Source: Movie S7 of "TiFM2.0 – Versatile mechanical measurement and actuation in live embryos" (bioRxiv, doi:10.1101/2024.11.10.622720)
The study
The authors build a tissue force microscope that inserts one or two soft cantilever probes vertically into live chicken or zebrafish embryos, moves them with piezo motors, and images probes and tissue from below to measure or impose forces.

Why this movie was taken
It is a two-probe test of tissue mechanics in the presomitic mesoderm (PSM) of live chicken embryos (about stage HH10). One probe (sending) is driven with a sine wave (10 V, 0.5 Hz); the other (detecting) is not driven. Probe spring constant 0.03 N/m. Top panel: anterior PSM (aPSM); bottom panel: posterior PSM (pPSM). Greyscale wide-field images; no fluorescent marker is stated. The bright spot (right) is the sending probe; the dark line or dark patch (left) is the detecting probe; the tissue lies between. The printed clock runs from 00:00:00 to 00:02:28, given as hh:mm:ss; whether the panels are in phase with each other is not stated. Scale bar 50 µm.

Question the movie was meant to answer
When one probe oscillates, how do the other probe and the tissue between them move at each location?

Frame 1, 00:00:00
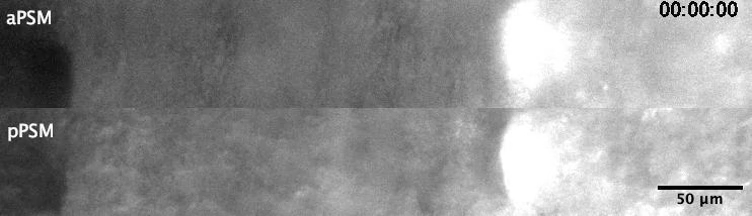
The presomitic mesoderm (PSM) is the unsegmented strip of mesenchyme flanking the neural tube, from which somites bud at the anterior end while new cells join at the tail end. In chick embryos, posterior PSM cells are motile, form no stable junctions and are sparser than anterior cells, and pulled axes grade from stiffer and elastic anteriorly to softer and plastic posteriorly [PMC11466625]. In zebrafish, the PSM solidifies anteriorly as cells slow and strengthen cadherin and fibronectin adhesion [PMC12633790]. The anterior tissue is therefore expected to be stiffer and more solid-like.

The experiment asks how each region passes on a push. The drive is set to shake the tissue once every 2 s, too fast for much cell rearrangement or growth, so the response should mainly reflect passive elasticity and viscous drag in cells, matrix and fluid. Any movement of the undriven probe would report force that has crossed the tissue.

At this moment, tissue spans about 255 µm between the probes in both regions, many cell diameters. The pPSM looks mottled and the aPSM smoother with faint transverse bands, which may reflect different packing, though focus could also contribute. No gap or tear is evident beside either probe. A single frame cannot show whether the tissue is at rest or already being displaced.

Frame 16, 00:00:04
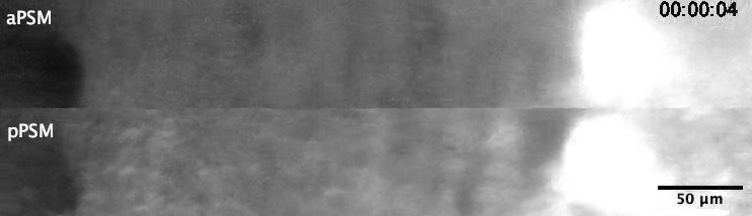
The tissue is being pulled, not pushed: the sending probe draws away from the detecting probe, stretching the PSM between them. The probe moves slowly at first and then faster, by roughly 45 µm in the aPSM and 35 µm in the pPSM. Tissue landmarks follow by smaller amounts with distance: aPSM bands shift about 23 µm nearer the driven probe and 16 µm farther away. The undriven probe is drawn along by about 6-7 µm in the aPSM and 9 µm in the pPSM, without an obvious delay. At 0.03 N/m, that is roughly 0.2 and 0.27 µN crossing the tissue.

This graded strain suggests that cell contacts and matrix carry tension, while attachments to neighbouring tissues probably take up part of the load. In the pPSM, a dark zone widens to about 23 µm on the trailing side of the driven probe. It may be local thinning, partial separation of loosely packed cells or the probe's insertion slit being pulled open, though probe shadow could contribute.

This one-way pull fills 4 s on the printed clock, too slow for a 0.5 Hz drive. The same study's single-probe movie at that setting shows a similar mismatch, so the clock is probably not real time.

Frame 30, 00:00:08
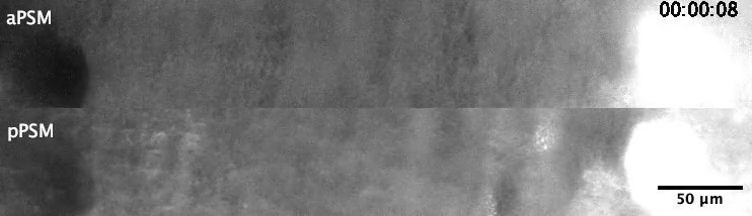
The PSM is stretched further, but the pull is dying away as the sending probe nears the end of its outward stroke. That probe moves about another 33 µm in the aPSM and 38 µm in the pPSM, then almost stops. Fine tissue texture sharpens as motion blur fades, so the pPSM's newly crisp speckles need not be a cellular change.

Deformation is uneven. The two aPSM bands travel roughly 15-20 µm, almost as a block, so most of the added strain lies near the probes. In the pPSM, a bright patch moves about 25 µm and the dark zone beyond it widens by about 15 µm, to nearly 40 µm. Textured tissue remains beside part of the probe, suggesting local yielding, thinning or a partly open insertion slit rather than clean detachment.

The detecting probes gain about 4 µm in the aPSM and 6-7 µm in the pPSM and do not recoil, so both regions still transmit tension, roughly 0.3 and 0.5 µN at full stretch. Tissue 35-40 µm from the anterior detecting probe, and only about 12 µm from the posterior one, has moved some 26 µm, well over the 11 and 16 µm of the probes themselves. Most of the imposed displacement is therefore absorbed by steep local strain or slip at both probes.

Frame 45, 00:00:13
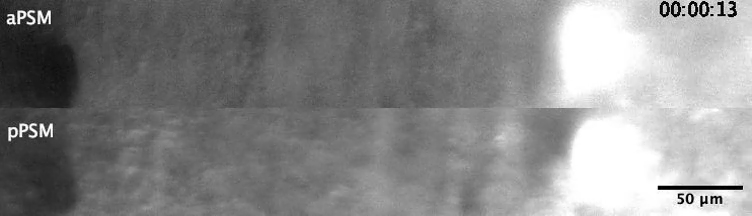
The stretched PSM is now shortening as the sending probe reverses, and both regions largely retrace their outward path, as expected of a mainly elastic response. The return starts slowly, then accelerates after about 10 s, bringing the sending probe back about 45 µm in the aPSM and 32 µm in the pPSM. The aPSM bands return about 21 µm nearer that probe and 15 µm farther away, so displacement still fades across the tissue.

In the pPSM, the bright patch moves back about 23 µm and the dark zone narrows by roughly 12 µm. This partial closure favours reversible opening or thinning over lasting detachment, although probe shadow could still contribute.

The detecting probe springs back about 6 µm in the aPSM and 10 µm in the pPSM with no clear lag, reporting drops of about 0.2 and 0.3 µN in transmitted tension. Intact cell contacts and matrix are probably recoiling, but the driven return also helps move the tissue, so passive recoil cannot be isolated.

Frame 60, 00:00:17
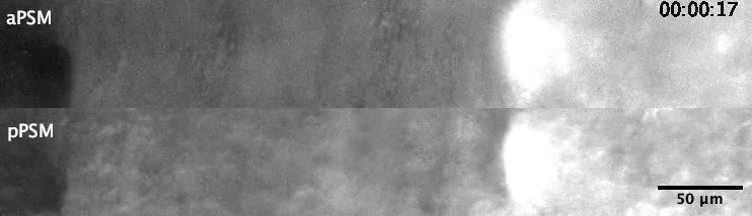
Both PSM regions finish unloading and come back close to their starting length, so this first stretch cycle leaves no obvious permanent deformation. The sending probe returns another 32 µm in the aPSM and 37-40 µm in the pPSM. It slows throughout and nearly stops around 17 s, slightly later in the pPSM. About 255 µm of tissue again separates the probes.

The aPSM bands move back with their driven probe, by roughly 14-17 µm. In the pPSM, the dark zone shrinks from about 25 µm to a thin rim and mottled tissue again abuts the probe, strengthening the case for reversible opening or thinning. Reclosure does not prove that every cell contact survived, since loose cells or the lips of an insertion slit could simply be pressed together again.

The detecting probes relax about 4 µm more in the aPSM and 5-6 µm in the pPSM, unloading roughly another 0.1 and 0.17 µN. Cell contacts and matrix probably store much of the stretch elastically, although the driven probe guides the return. A full cycle takes about 17.5 s on the clock where the drive should take 2 s, so how much slow viscous relaxation could occur within it remains uncertain.

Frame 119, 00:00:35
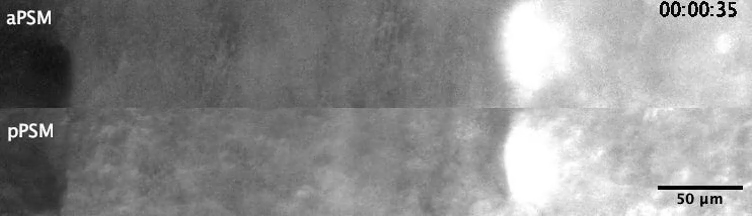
Both PSM regions go through another stretch and release and return almost to their starting configuration. The sending probe again travels about 77 µm in the aPSM and 72 µm in the pPSM, matching the first stretch, and the aPSM bands move out by roughly 30 and 43 µm before returning. This repeatability shows no visible damage, progressive flow or permanent lengthening.

In the pPSM, the dark zone reopens to about 38 µm at full stretch, in the same place and with textured tissue still beside the probe. It is about equally wide at matching positions on the way out and back. Either cells part or thin along an established compliant zone or the insertion slit is pulled open behind the probe; in the same study's slower two-probe stretch, dark openings form on the trailing side of the probes. Probe shadow remains possible.

The detecting probe shifts about 11 µm in the aPSM and 15-16 µm in the pPSM and returns, so roughly 0.33 µN crosses the anterior tissue and 0.45 µN the posterior. Posterior tissue transmits more here, not less, so the expected softer posterior response does not show in this readout.

The cycle is sampled smoothly but takes about 18 s on the clock; its mismatch with 0.5 Hz suggests the clock is not real time, leaving the true strain rate uncertain.

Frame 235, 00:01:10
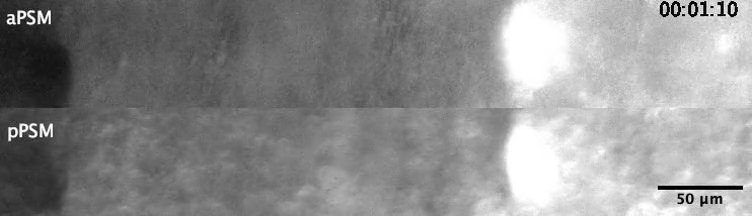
Both PSM regions have come through two more stretch-release cycles with no visible change in mechanical state. At the matching resting phase, the aPSM bands, the pPSM mottling and both detecting probes are back within about 1 µm. Cells have therefore not flowed or exchanged neighbours enough to lengthen either region. The cell contacts and matrix have not visibly fatigued.

In the latest cycle, the sending probes travel roughly 70-77 µm, while the detecting probe moves about 11 µm in the aPSM and 15 µm in the pPSM. Transmitted force stays near 0.33 and 0.45 µN, with neither softening nor active stiffening apparent. The posterior probe's larger response may reflect shared load in neighbouring tissues or a different grip on the probe as much as the PSM itself.

The pPSM's dark zone reopens to about 38 µm and closes again, probably through reversible parting, thinning or opening of the insertion slit. A smaller dark pocket farther into the tissue is present even at rest and widens from about 8 to 12 µm at full stretch, as a pre-existing gap or furrow would when strained. The pPSM sending probe trails the aPSM one slightly, but as both are driven, this is not evidence of tissue viscosity.

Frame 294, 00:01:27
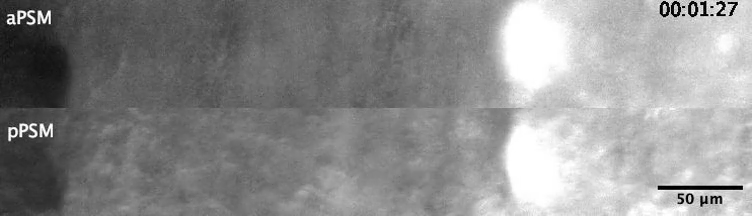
Both PSM regions complete one more stretch and release on the clock, and their mechanical state does not visibly change. The sending probes travel about 77 µm in the aPSM and 72 µm in the pPSM, while the detecting probes move about 11 and 15-16 µm and return to within 1 µm. Transmitted force therefore stays near 0.33 µN anteriorly and 0.45 µN posteriorly, with no sign after these five loadings that cells have softened, torn or stiffened by remodelling their actomyosin or contacts.

The aPSM bands again move out by roughly 30 and 42 µm and return. In the pPSM, the dark zone reopens to nearly 40 µm in the same place, then closes to a thin rim.

Tissue beyond the sending probes adds support for reversibility: textured cells fill in again as each probe returns, and a bright aPSM landmark there regains its position. The probe has not visibly cut a lasting channel, so cells and matrix around it probably deform and recoil, though hidden slip at its surface remains possible.

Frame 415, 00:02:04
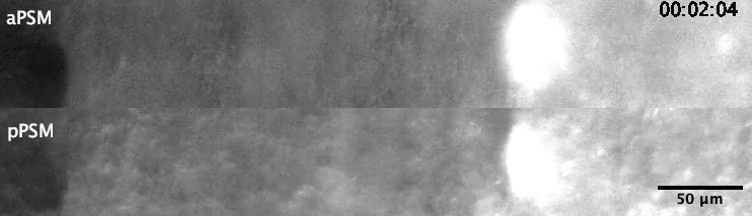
The tissue itself does not visibly change state over two more stretch-release cycles, each lasting about 18 s on the clock, but the anterior detecting probe settles slightly. After seven loadings, the aPSM bands and pPSM mottling are back within about 1 µm of their resting positions, and the pPSM detecting probe with them. The aPSM detecting probe now rests about 2 µm farther from the driven probe than after the first cycle, most of it gained in these two cycles. Its stroke is unchanged, so cells pressed against it are probably moulding or slipping locally, or a small baseline tension is relaxing; slow probe drift could look the same.

In the latest cycle, the sending probes travel about 77 µm in the aPSM and 72 µm in the pPSM, and the detecting probes about 11 and 15 µm. Roughly 14% of the displacement therefore reaches the anterior detecting probe and 21% the posterior one. The shorter pPSM stroke does not show greater resistance, because the unloaded strokes are unknown.

The pPSM's dark zone reopens to about 36 µm and is similarly wide shortly before and shortly after full stretch, at nearly the same probe position. Such retracing suggests that recoil of cell contacts and matrix dominates over slow viscous relaxation. Small energy losses would escape this resolution, and the driven return helps close the zone.

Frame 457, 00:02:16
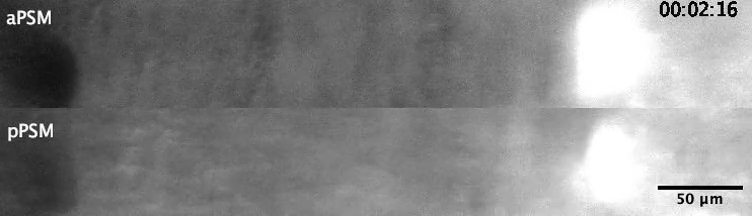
Both PSM regions are stretched again, peak near 00:02:12, and are now partway through release with no visible loss of tension transmission. The sending probes travel about 76 µm in the aPSM and 72 µm in the pPSM, then return roughly 34 and 26-30 µm. The detecting probes are drawn about 11-12 and 15-16 µm and have begun to spring back, so about 0.35 µN still crosses the anterior tissue and 0.45 µN the posterior. In the aPSM, the detecting probe sits within about 1 µm of the same place on the way out and back for the same sending-probe position, again suggesting mainly elastic recoil of contacts and matrix.

The pPSM's dark zone reaches about 36 µm, with textured tissue beside the probe. At the very end of this interval the dark zone and the cell mottling fade together as the posterior image streaks, while its sending probe takes a step almost twice as long as the ones before. The anterior image stays clear. This is motion blur from a sudden speeding-up of the posterior probe, so it does not show closure of the zone or a change in cells.

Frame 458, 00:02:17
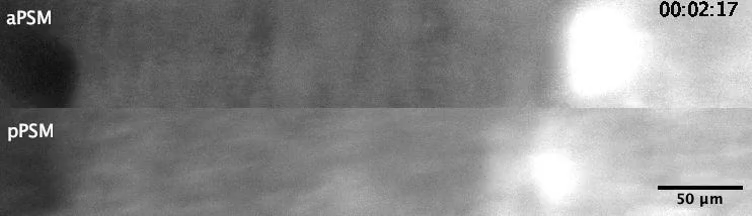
The posterior tissue now unloads abruptly, while the anterior tissue keeps shortening gently. In a single step of about 0.3 s on the clock the pPSM sending probe returns roughly 30 µm, some nine times its previous pace, against about 5 µm for the aPSM probe, so the two regions no longer move in step. The pPSM detecting probe springs back about 5 µm, a loss of roughly 0.16 µN of transmitted tension; its aPSM counterpart barely moves.

This looks like a change in the imposed motion, not a tissue response: the probe moves along the direction of its ordinary return but far faster, its bright image shrinks and shifts about 4 µm sideways, and the mottling smears obliquely. Probably the drive was reset or switched off, though a disturbance of the probe or stage is possible. Tissue farther from the probe has also jumped back toward its resting position within this step, as stretched cells and matrix would when the pull is let go. Sudden slip or rupture at the probe cannot be excluded, because blur hides the dark zone and the state of cell contacts.

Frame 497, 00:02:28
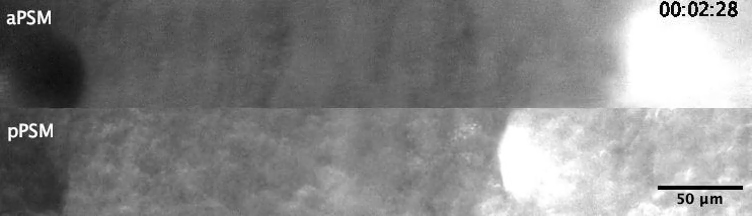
The posterior tissue has been let go and finishes recovering slowly, while the anterior tissue finishes recoiling and is stretched again. The pPSM sending probe is back near its resting place by about 00:02:18, roughly 255 µm from the detecting probe. The mottled cells again abut it with only a thin dark rim, so the abrupt release left no visible tear, making the rupture I considered at 00:02:17 unlikely.

The posterior drive has probably stopped, yet the panel still changes. Just after the jump, posterior tissue lies about 3-5 µm short of its earlier resting position and then creeps home, fast at first and then slower, to within about 0.5-1 µm at the end. This tail is about a tenth of the stretch and half gone in roughly 3 s on the clock. It fits a mostly elastic tissue with a small viscous part. However, the sending probe edge also creeps about 3 µm the same way, so slow settling of the actuator could be carrying the tissue.

The aPSM reaches its shortest length near 00:02:21, then lengthens as its probe moves out about 70 µm. Its bands follow by roughly 28 and 40 µm and its detecting probe by 10 µm, so anterior cells and matrix still transmit about 0.3 µN, as in earlier cycles.

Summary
The PSM behaved as a linked, mostly elastic material: cells, contacts and probably matrix carried tension from the driven probe to the undriven one. From 00:00:00 both regions were stretched together eight times, each cycle lasting about 17.6 s on the clock. Sending probes moved about 77 µm (anterior) and 72 µm (posterior) across about 255 µm of tissue, and tissue landmarks followed by less. The detecting probe moved about 11 µm in the aPSM (0.33 µN) and 15-16 µm in the pPSM (0.45 µN). Through 00:02:04 tissue landmarks returned to within about 1 µm, with no visible tear, flow or stiffening; only the anterior detecting probe's resting place slid back by about 2 µm. At about 00:02:17 the posterior drive probably stopped: the tissue unloaded abruptly, then crept the last 3-5 µm home. The anterior tissue was stretched a ninth time by 00:02:28.

The motion is smoothly sampled at about 59 frames per cycle. If that is the 2 s drive, the clock runs about ninefold slow; the study's single-probe movie at 0.5 Hz shows a mismatch too. Rates stay uncertain, and the posterior creep may really last about 1 s.

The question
Partly answered. In both regions the undriven probe moves with the driven one, within about 6° of phase, by roughly 14% of the imposed displacement in the aPSM and 21% in the pPSM. Tissue between moves by graded amounts, 26 µm near the detecting probe to about 44 µm farther along in both regions, so the detecting probe moves well under half as far as tissue nearby. A dark zone opens to nearly 40 µm beside the posterior driven probe. Compare 00:00:00 with 00:00:13 for partial stretch, 00:01:10 and 00:02:04 for recovery, and 00:02:28 for the anterior stretched beside the posterior at rest. Regional stiffness cannot be ranked from one recording each, because true timing, unloaded strokes, grip on each probe and neighbouring tissue loads are unknown.

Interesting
1. *Strain concentrates at both probes.* In both regions tissue lengthens about 50% beside the driven probe and at least 40% just in front of the detecting probe, but mostly only 5-20% between. Cells may yield or slip at the probes while the middle is dragged along with its lateral attachments. The pattern is fairly certain, its cause is not. Track labelled nuclei before and after freeing the PSM from neural tube and lateral tissue.

2. *A posterior zone opens and recloses repeatedly.* Loosely packed cells may part along fluid-filled spaces, or the probe's insertion slit may be pulled open: in the study's slower two-probe stretch, dark openings trail the probes, larger in the aPSM than in the pPSM. Reopening is clear; the cause is a guess, and shadow could mimic it. Image membranes and a dextran tracer in three dimensions.

3. *The posterior transmits more force here*, despite the expected anterior stiffening. By the study's readout, in which a smaller amplitude difference between probes means stiffer tissue, the posterior difference is smaller (about 57 against 66 µm). Grip, probe depth or neighbouring tissue may dominate. The posterior detecting probe also runs slightly ahead of its driver, and its tissue creeps after release, both as a small viscous loss would give, though actuator settling could contribute. Confidence is low. Vary frequency across embryos, swap probe geometry, and perturb fibronectin or actomyosin.

